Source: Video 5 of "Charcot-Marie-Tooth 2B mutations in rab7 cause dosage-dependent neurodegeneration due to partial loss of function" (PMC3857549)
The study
Rab7 is a small GTPase that regulates endosomal maturation. Four single amino-acid changes in it are linked to the inherited neuropathy CMT2B. The authors express Venus-tagged normal and mutant Rab7 proteins in Drosophila and test how the mutants behave in sensory and motor neurons.

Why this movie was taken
It is one of a series of live recordings comparing Rab7 variants in the eye and in photoreceptor terminals; this one is the CMT2B mutant V162M in the eye (cell bodies). Pupal eye-brain complexes (about 20–30% of pupal development) were dissected, embedded in agarose and imaged by resonant-scanning confocal with a 63x glycerol lens. Green: Venus-Rab7-V162M. Red: spin-RFP, a lysosomal marker (spinster). Yellow: overlap of the two. Single merged panel with black bars above and below. The methods give 3D stacks every 30 s; how the movie's frames map onto time or depth is not stated, and no clock or scale bar is visible in the frames supplied.

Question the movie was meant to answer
Where is the mutant Rab7 found in the cell bodies, and how does its signal relate to the lysosomal marker over time?

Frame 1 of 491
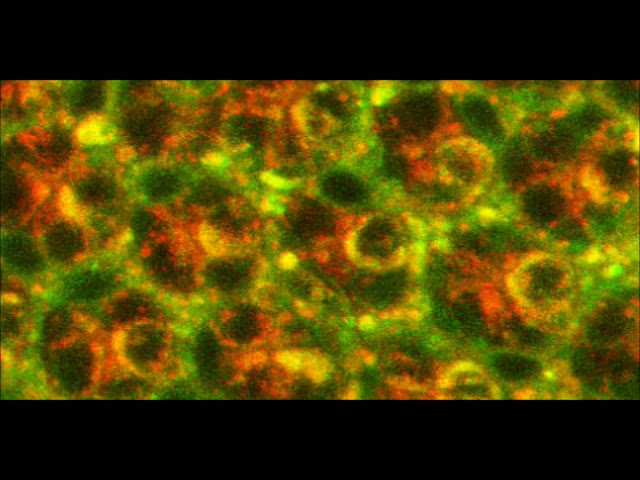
These are cell bodies of the developing pupal fly eye, packed closely together; the dark ovals are most likely nuclei, which both markers leave largely empty, with thin cytoplasm around them. In that cytoplasm, endosomes mature by exchanging Rab5 for Rab7. Normally, GTP-bound Rab7 sits on late endosomal membrane and recruits effectors for transport and for fusion with lysosomes; after GTP hydrolysis, GDI extracts it to the cytosol for another round. In biochemical work elsewhere, CMT2B substitutions such as V162M loosen nucleotide binding, so this cycle is altered. The experiment asks whether the mutant still reaches membranes, and whether these are the late, degradative compartments marked by Spinster.

At the start, Rab7-V162M appears in two pools. A diffuse haze through the cytoplasm probably combines cytosolic protein with vesicles too small to resolve. A concentrated pool lies in rounded or elongated bodies, many also carrying Spin-RFP, consistent with mutant Rab7 reaching late endosomes or lysosomes. The overlap is partial: some bodies are Rab7-rich with little Spinster, while many small puncta near nuclei are mainly Spinster. Several cells show both markers in rings around dark centres, either perinuclear compartments or swollen vacuoles. One frame cannot show exchange or movement, nor establish a defect without wild-type Rab7.

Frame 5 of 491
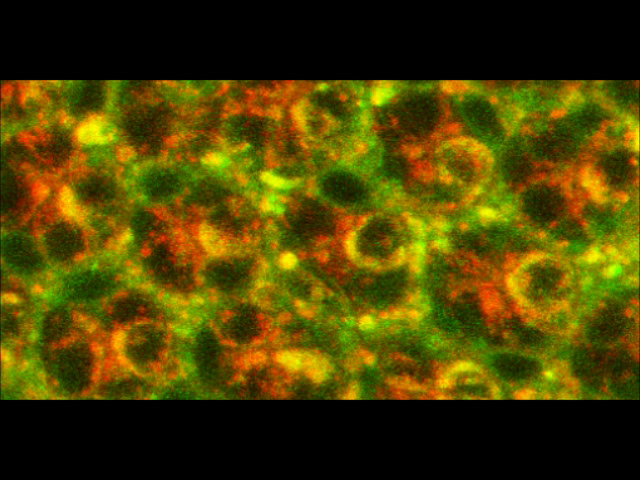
The cells show no detectable change: every Rab7-V162M body, Spinster-rich punctum and double-labelled ring keeps its place, shape and balance of markers, including the round double-positive body and the small Spinster puncta around nearby nuclei. This should not be read as arrested traffic. Even the fine speckle within the cytoplasm looks the same, so these frames probably repeat one recorded time point, and little or no biological time may have passed.

Exchange of Rab7 between membrane and cytosol would be invisible here in any case, because molecules can turn over on a compartment while its total signal stays constant; measuring that would need photobleaching. The partial overlap of mutant Rab7 with Spinster therefore stands as first described, and whether these compartments move, fuse or gain and lose either marker remains open.

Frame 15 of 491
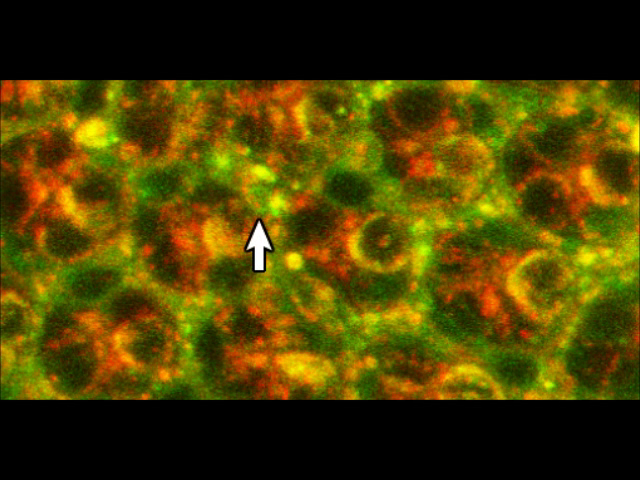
The endosomal compartments are now visibly rearranging while most cell bodies hold their places. At the site the authors' arrow marks, the elongated Rab7-V162M-rich body has become shorter and rounder, and between it and its neighbour a small round compartment has come into view, outlined by a thin Rab7 rim around a dimmer centre with no more Spinster than the cytoplasm nearby. It is probably an enlarged late endosome: in the authors' companion recording of wild-type Rab7, the normal protein outlines many small round compartments like this one. Here the rim is faint against the cytoplasmic haze. Whether the two bright bodies touch it or merely lie beside it cannot be told from a single plane.

A nearby body that began with a strongly double-positive half is now mostly Rab7, while the compact double-positive body has shifted only slightly and kept both markers. So V162M-positive compartments remain dynamic, probably through motor-driven transport and membrane remodelling. Some nuclear outlines and rings also changed, so tissue or focal drift could explain part of this, including the apparent loss of Spinster.

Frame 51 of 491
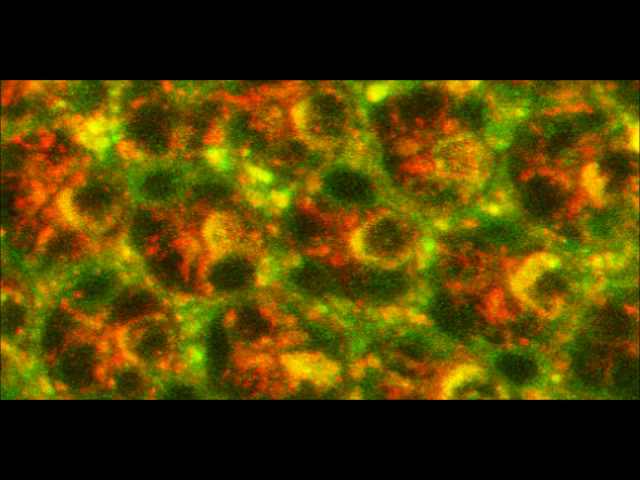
Mutant Rab7 and Spinster compartments keep reorganising around the previously marked site, and their overlap there has increased. The small Rab7-rimmed compartment keeps its dim centre at first; then Spinster at its place wavers and ends about 40% higher, with Rab7 about a quarter higher, and a tight cluster of double-positive bodies stands where the rim was. A late endosome receiving lysosomal membrane would look like this, but so would double-positive neighbours moving over it or into the plane, so fusion is unresolved. The nearby body that had become mostly Rab7 first regained Spinster at its centre, then became a compact double-positive body as a Spinster-rich compartment appeared beside it. A lysosome may have docked or fused with a Rab7-bearing endosome, but simple overlap in depth would look similar. Its earlier loss of Spinster was therefore probably not lasting.

The compact double-positive body held its place for most of the interval, then vanished abruptly. It more likely left the optical plane than was degraded, since nearby nuclear profiles also changed. Large double-positive rings and crescents persist, so much of the V162M signal remains associated with Spinster-positive compartments.

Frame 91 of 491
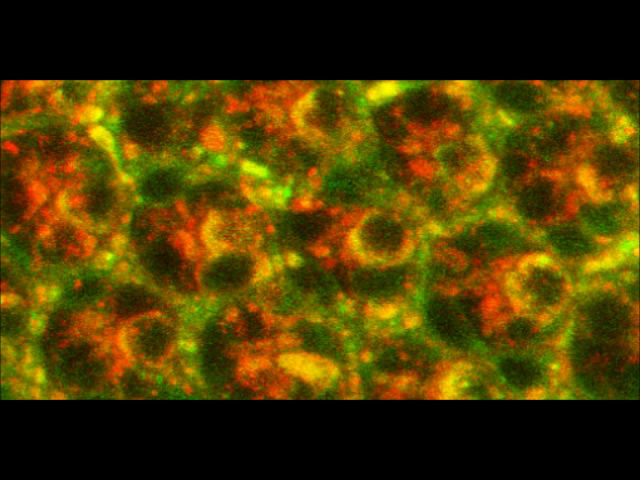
Mutant Rab7 compartments are being drawn out along a boundary between cells. A broad cluster carrying both Rab7-V162M and Spinster sends a narrow tail beside the neighbouring nuclei early in the interval. The tail soon ends in a small bulb, and the cluster then thins until its upper part looks almost separate from a tapered, double-positive body below. This may be one late endosome-lysosome tubulating or being pulled by motors. It could equally be several endosomes lining up in cytoplasm squeezed between cells. The tail persists, so it is not a passing overlap, although fission is unproven.

The compact double-positive body that had vanished near the tissue centre returns at the same spot for a single recorded image, then dims again. That confirms it had left the plane rather than been degraded. Elsewhere, one crescent opens into a ring, and a grainy disc alternates between filled and dark-centred. Both are expected if an endolysosomal shell around a nucleus or vacuole is cut at slightly different depths, so these probably do not show vacuole growth. At the previously marked site the Rab7-rich body persists, while the cluster beside it keeps gaining Spinster relative to Rab7, a lasting rise in overlap there.

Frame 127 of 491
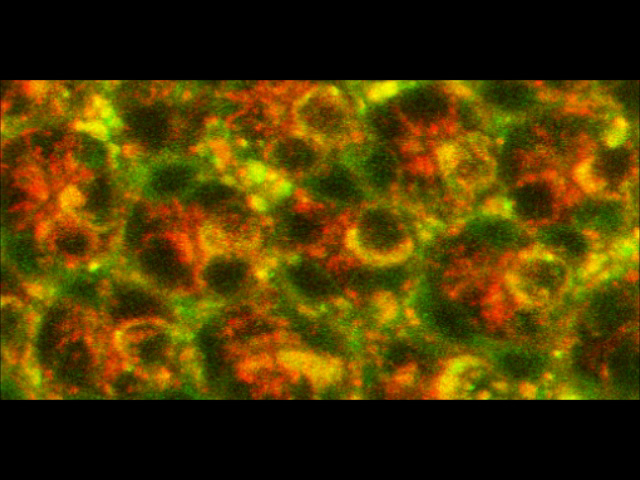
The mutant Rab7 compartment drawn out between cells has lost most of its tail. The tail stayed slender and double-positive for most of the interval, then shortened and faded over the last few recorded images to a short stub, below a compact group of Rab7-V162M- and Spinster-positive bodies. This fits a tubule or a line of endosomes being pulled back, but the tail may also have tilted out of the plane. No separate fragment is clearly left behind, so fission looks less likely than it did.

Near the tissue edge a large, strongly double-positive body brightens early and stays, and the compact body near the centre again returns for one recorded image and dims, so endolysosomes keep moving in and out of the section. At the previously marked site, the elongated Rab7-rich body rounds up late, among several rounded neighbours that still carry relatively more Rab7 than Spinster. Endosomes there probably regroup or relax from stretching; fusion is not resolved.

One large double-positive ring gradually loses its dark centre, while another turns from patchy to complete and back, again suggesting shells cut at changing depths. The thick ring at the centre of the tissue persists, its label now mainly along one side.

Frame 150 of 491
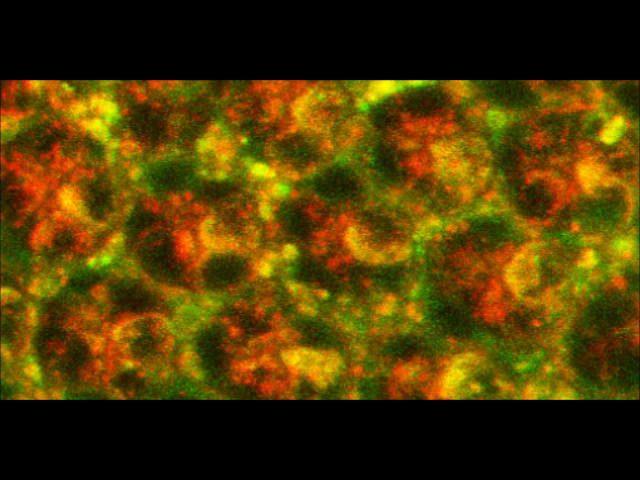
Several endolysosomal shells fill and partly clear together, which says more about where they are cut than about their membranes. The central and right-hand rings, the upper-right disc, the top ring and the left-central crescent all lose much of their dark centres in the same recorded image about 40% of the way to two-thirds of the way through, and most do so again at the end; the lower-left ring does not. A tissue shift or tilt carrying most shells through the section is the likeliest cause. The rings end as thick caps, and the cap of the central shell lies on the half toward the nearby Spinster-rich cytoplasm, so late endosomes and lysosomes may still crowd that side of a nucleus or vacuole. Another crescent further along thickens into a solid double-positive patch as the dark profile it enclosed shrinks and a neighbouring one enlarges, again a new depth of section.

Smaller compartments probably do regroup. The clustered rounded Rab7-rich bodies spread into a looser chain between nuclei, and a double-positive band between cells near the edge separates into discrete bodies. Beyond the tail's stub, a Rab7-rich punctum shows where the tail had ended, then fades, so its end may have been dipping in and out of the plane. V162M remains associated with Spinster, with no evident wholesale release into the cytosol.

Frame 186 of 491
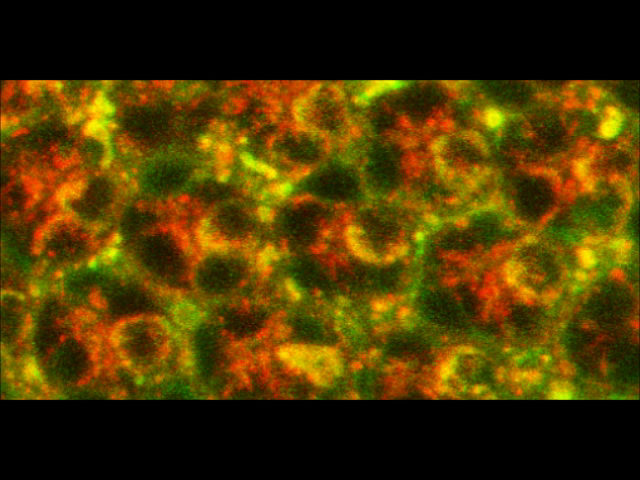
Mutant Rab7 also occupies a compartment with little lysosomal marker: the authors' arrow at frame 168 picks out a broad, rounded Rab7-V162M-rich, Spinster-poor body beside the lower ring, roughly half as wide as a nucleus and still there at the end. Its Rab7 is slightly stronger around a broken rim than at its centre, so it is probably a swollen late endosome that has not acquired Spinster, though a ring of clustered endosomes is possible. In the companion wild-type recording Rab7 outlines many small round compartments much more sharply. One example with weak contrast does not show failed maturation.

Between nuclei, the looser chain of Rab7-rich bodies draws into a nearly continuous rod, by alignment, tethering or fusion. Farther off, beside the upper-right shell, a hazy Rab7 patch quickly becomes a compact, very bright double-positive body and then stays, so an endolysosome has probably clustered or moved into the plane.

Dark nuclear profiles enlarge together, and a grainy disc gradually opens into a ring. The right-hand cap becomes almost a full ring, then patchy, so its one-sided label was not a lasting redistribution. The tissue is probably being cut closer to the middle of these nuclei. The central crescent persists, which still allows real crowding there.

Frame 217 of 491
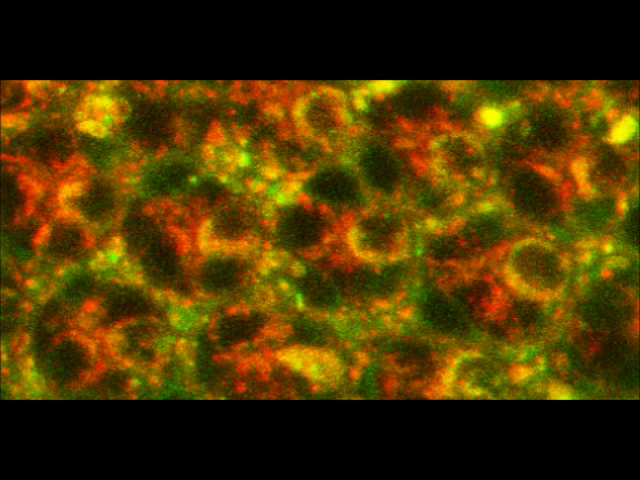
Mutant Rab7 compartments are dispersing between nuclei. The nearly continuous Rab7-rich rod breaks early into separate bodies, which then stay as a loose cluster, some Rab7-rich and others also carrying Spinster. Such quick, clean separation fits aligned or tethered endosomes coming apart better than one fused tubule, though fission remains possible. Just outside the right-hand ring, another compact double-positive body fades more gradually into smaller bodies, so it was probably a cluster, unless it sank out of the plane; the very bright bodies beside the upper-right shell and at the tissue edge persist.

The round Spinster-poor compartment marked by the arrow briefly meets the lysosomal marker. Spinster and Rab7 both brighten on one side of it, Spinster by about a third, while its other half stays Rab7-rich; Spinster then falls back by the end. A lysosome may have docked there, or passed above or below; no lasting delivery is shown.

The upper-left double-positive cluster lengthens its stub back into a tail for much of the interval, then appears abruptly as a grainy disc. Nearby nuclear profiles shift too, so a new depth of section is likelier than rapid rounding-up. Its earlier shortening was not a lasting retraction.

The right-hand patchy shell becomes a smooth, thin ring with a dark centre, supporting label around a nucleus, while the lower-left ring turns patchy. V162M remains on both Spinster-positive and Spinster-poor compartments.

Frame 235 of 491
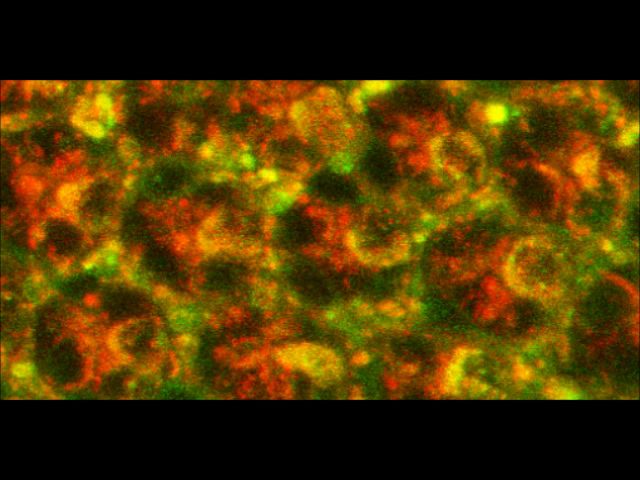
Perinuclear endolysosomal shells are being cut nearer their edges, which makes them look filled while V162M stays associated with Spinster. The upper ring progressively closes into a grainy double-positive disc, and the cap near the tissue centre broadens into a patch. The right-hand ring thickens and partly fills, clears, then becomes grainy again. Such quick reversal fits a wavering depth of section around nuclei better than membrane growth or vacuole filling. The central crescent still keeps its label on one side, so real crowding there remains plausible.

Farther right, Spinster-rich membranes gradually curve around a hazy Rab7 area until they nearly enclose it. These could be lysosomes gathering around a nucleus, or another shell entering the plane. The double-positive body above it widens, narrows and widens again, so lasting fusion is not supported.

Between nuclei, a short Rab7-rich rod disappears early, while the loose Rab7-rich cluster and the Spinster-poor body persist. Mutant Rab7 therefore continues to occupy both kinds of compartment.

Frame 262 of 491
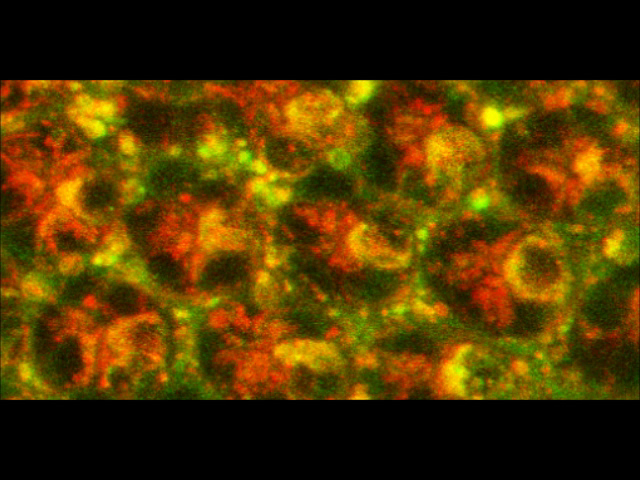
Most of the Rab7-V162M on large structures lies in an endolysosomal layer around nuclei or vacuoles, and that layer appears uneven. Several separate shells change in step: the central crescent, the right-hand ring, the cap beside the crescent and the one below first thin and open around cleaner dark centres, then thicken or fill again at the end, as an upper-right ring abruptly becomes a solid disc. Unconnected cells are unlikely to remodel together so quickly and reversibly, so a shifting depth of section fits best. The central crescent nevertheless keeps its label against Spinster-rich cytoplasm throughout, which strengthens the case for real crowding there.

The Spinster-rich membranes that had nearly enclosed a hazy Rab7 area are lost early, so lasting lysosomal gathering is not supported.

Between cells, a compact Rab7-rich, Spinster-poor body appears early and persists, perhaps a late endosome carried in or brought into the plane. The older Spinster-poor body beside the lower-left ring fades to small puncta, by dispersal or loss of focus.

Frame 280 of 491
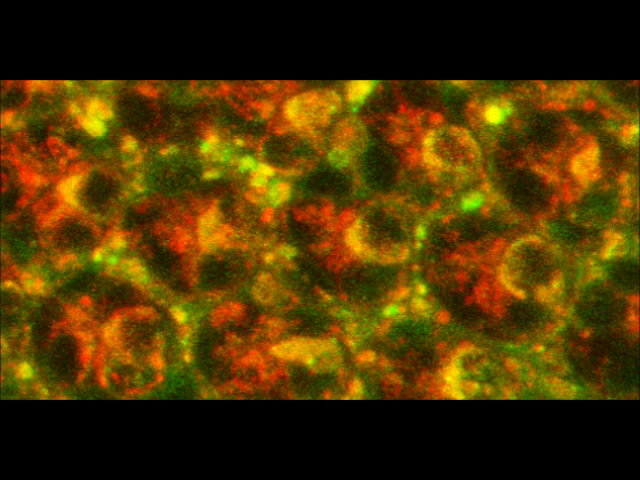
The perinuclear endolysosomal shells reopen, which supports the view that V162M and Spinster label a layer around nuclei or vacuoles whose apparent filling depends on where it is cut. The upper-right disc becomes patchy, then ends as a ring with a dark centre. The central crescent's dark interior enlarges as a thin rim extends most of the way round, yet its thickest label still faces the Spinster-rich cytoplasm. That asymmetry surviving several depths of section is the best evidence so far for endolysosomes really crowding one side. The right-hand ring instead thins and opens below, so these shells do not all change alike.

Smaller compartments differ in composition and keep their identity. A compact Spinster-rich, Rab7-poor punctum beside the lower-left nuclei barely moves, probably a lysosome carrying little mutant Rab7. Between cells, the Rab7-rich, Spinster-poor body flattens without acquiring Spinster, perhaps squeezed, pulled or tilted. No lasting exchange of markers or fusion is evident.

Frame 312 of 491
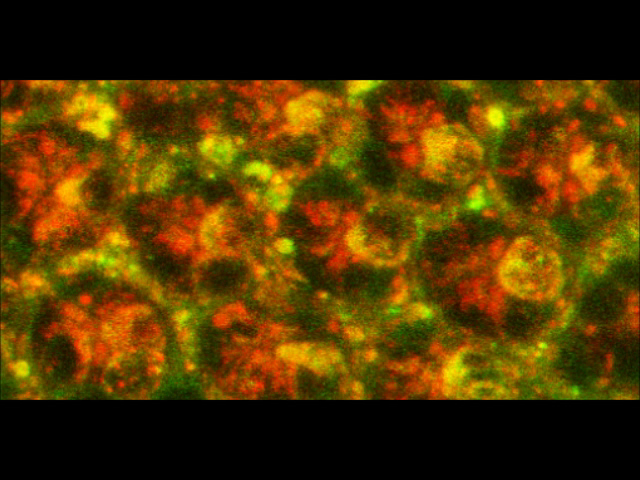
The double-labelled shells close again, with most of the change late. The right-hand shell first completes into a clean ring, then it, the lower-left and the upper-right rings become grainy discs within a few recorded images of one another, while the central crescent partly fills. Such near-synchrony in separate cells again points to a section grazing each endolysosomal layer. Yet neighbouring dark ovals stay largely empty and never gain a comparable rim, so the shells may belong to a distinct kind of compartment; calling them all perinuclear is less secure than earlier notes implied. The crescent's label still faces Spinster-rich cytoplasm.

Between cells, the Rab7-V162M-rich, Spinster-poor body nearly vanishes, then returns as a compact wedge with a Spinster-rich punctum against it. It probably dipped out of the plane, and this is apposition without proven fusion.

Between nuclei, Rab7-rich bodies align into a narrow strand, then separate into rounded bodies, which again favours reversible clustering. Nearby, a compact body carrying both Rab7 and Spinster strongly appears early and persists. It lies almost exactly where the compact double-positive body stood at the start of the recording, so this may be the same endolysosome back in the plane, or a spot in the cytoplasm where endolysosomes repeatedly gather.

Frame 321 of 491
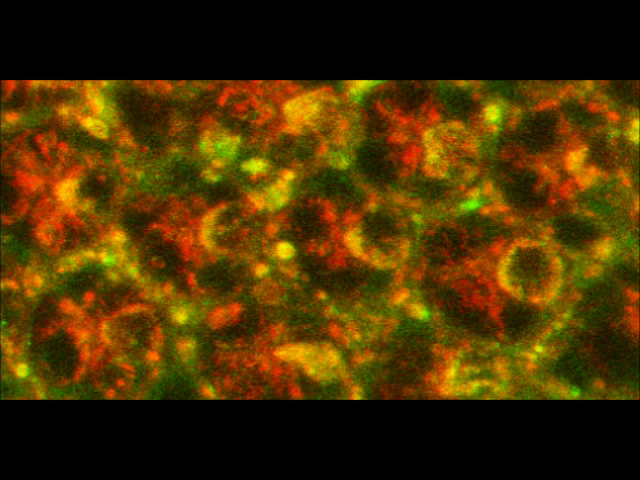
The endolysosomal shells reopen in two quick steps, which again fits a deeper cut through each shell better than membrane remodelling. The right-hand grainy disc clears to a ring with a dark interior, the lower-left one opens in the same steps, and the central and left crescents thin, while the upper-right disc stays grainy. Rab7-V162M and Spinster remain together in each rim.

The shells also recur in a regular way: several sit on the same side of a Spinster-rich core, within a group of unrimmed dark ovals. If these groups are developing ommatidia, the shell may surround the nucleus of one particular photoreceptor, and its one-sided label may reflect that cell's polarity. That is a guess, but it would explain why neighbouring nuclei lack rims and makes random crowding less likely.

Between cells, the Rab7-rich wedge flattens without acquiring Spinster, so the apposed punctum did not lead to lasting fusion. The compact body between nuclei looks rounder and keeps both markers in nearly equal strength, as it has since it appeared; its small swings in balance do not show Spinster being gained.

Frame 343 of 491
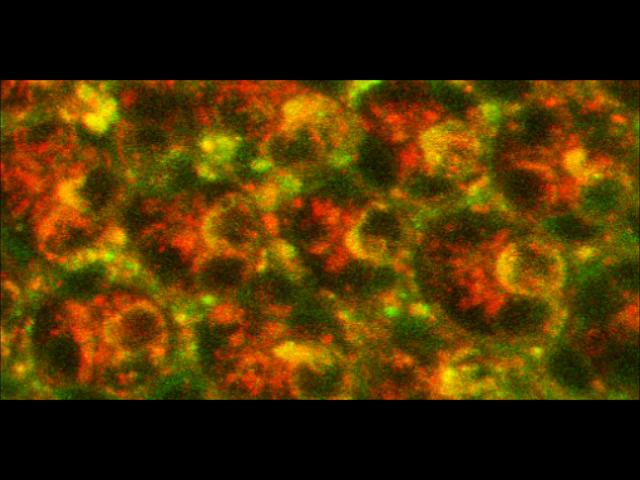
Patches carrying Rab7-V162M and Spinster prove to be thick caps on shells. The solid patch near the top opens gradually onto a dark oval, and the one near the bottom does so late. Meanwhile the right-hand ring thickens on the side facing its Spinster-rich core, as the central crescent already did. That core, its dark ovals and the single rimmed one are now enclosed by a faint, round Rab7-labelled outline. This strengthens the guess of an ommatidial cluster with endolysosomes polarised in one cell, though cell identity remains unproven.

Between nuclei, the compact double-positive body fades, returns quickly, then broadens into a loose wedge. The dip was probably a focus change; the broadening suggests a cluster spreading, or a different slice through it. The flattened Rab7-rich, Spinster-poor body between cells disappears early; a weaker body with a more even balance of markers shows near its place later. That could be the same endosome with Spinster gained or a neighbour brought into the plane. The very bright double-positive body beside the upper-right shell also dims early, after persisting through many recorded images. Small Rab7-rich puncta appear elsewhere, so mutant Rab7 still occupies compartments with and without much Spinster.

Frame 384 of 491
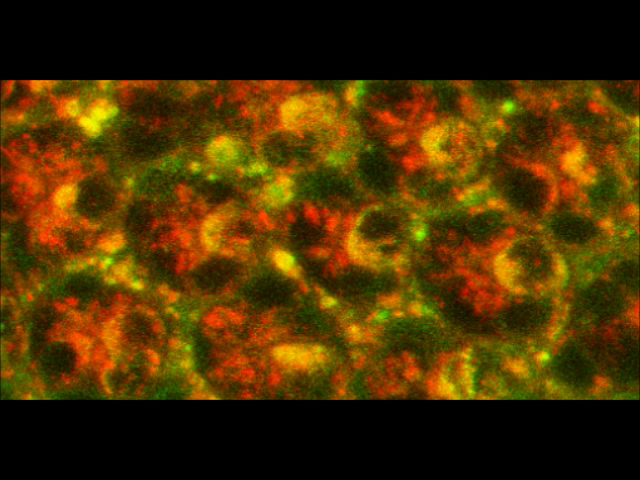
Between nuclei, the loose wedge of endosomes is replaced by a compact, brightly double-positive body. The wedge first dims and stretches, then the body appears abruptly beside a smaller double-positive punctum. That punctum is soon gone while the body lengthens and stays, so they may have joined, though the punctum could equally have left the plane. A thin, beaded strand then leads from the body along the narrow cytoplasm between cells to a second punctum. This resembles the earlier tail and suggests endolysosomes strung along a shared track or squeezed between cells; a continuous tubule is not proven.

The shells keep their one-sided label. The left-central ring opens into a crescent facing its Spinster-rich core, and the upper-right disc opens, refills and ends as a thick cap, so the asymmetry again survives different depths of section. The lower patch loses its dark oval, probably through depth.

Small Rab7-V162M-rich, Spinster-poor puncta appear near the upper right and beside the central crescent, so both kinds of compartment persist.

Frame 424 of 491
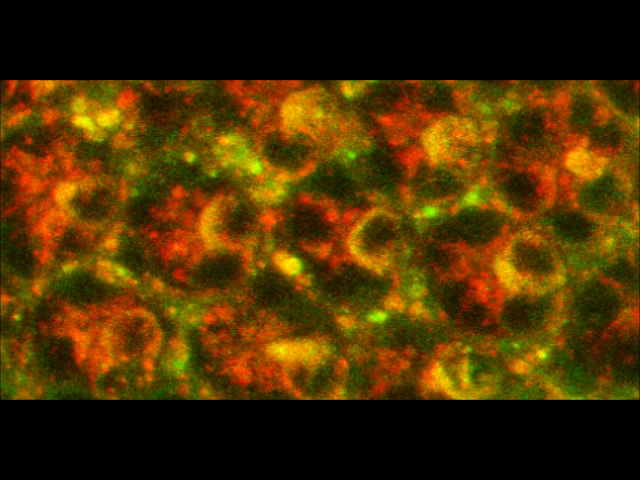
Between nuclei, Rab7-V162M compartments loosen in one place and hold together in another. A rounded, hazy Rab7-rich body near the upper-left crescent turns grainy, then spreads into an irregular patch, as a compact Rab7-rich, Spinster-poor punctum brightens at its edge and stays. This fits a cluster of endosomes coming apart, though a different depth of section could also uncover its members. The double-positive body between nuclei persists, while its beaded strand fades, partly returns, then is reduced to a few puncta, which favours separate endolysosomes over one stable tubule.

Two other Rab7-rich bodies remain Spinster-poor: one brightens early along the lower cytoplasm and persists; another, near the central crescent, is lost before a similar one appears slightly farther up, possibly by transport.

The left-central crescent lengthens around a cleaner dark interior, and the lower patch regains its dark oval, while the upper-right cap becomes a grainy disc. Depth explains these opposing changes best; label facing the Spinster-rich core again survives.

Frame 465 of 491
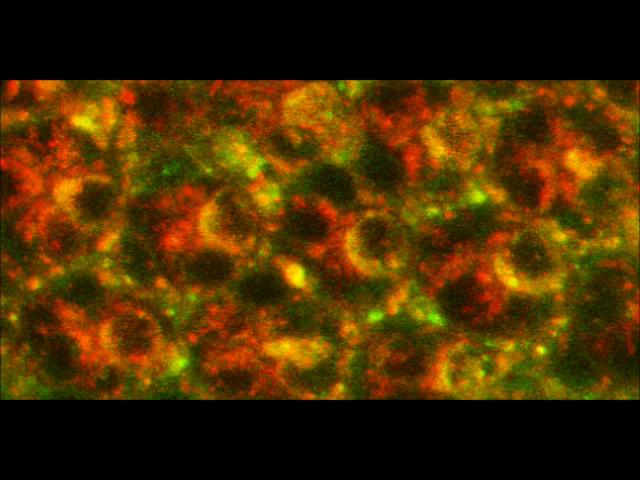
Rab7-V162M is gathering into more compact bodies in the cytoplasm between cells while staying low in Spinster. Beside the lower-left ring, a Rab7-rich patch dims, then becomes a tight, bright body about midway and keeps its place. Just above it, a long-standing Rab7 haze shows two small puncta only at the end. Along the lower cytoplasm, the older Spinster-poor body gains a similar neighbour, also late. Late endosomes may be clustering or arriving by transport, although each could also have come into the plane; none shows lasting Spinster gain.

The double-positive body between nuclei persists and its long axis turns, with no renewed strand, so it looks like a stable endolysosome or tight cluster.

Among the shells, the far-left one fills and then reopens cleanly, the right-hand ring is reduced to its thick core-facing side while its interior stays dark, then regains more of its rim, and the upper-right disc partly opens. This fits changing depth, yet the thick label again stays on the side facing the Spinster-rich core.

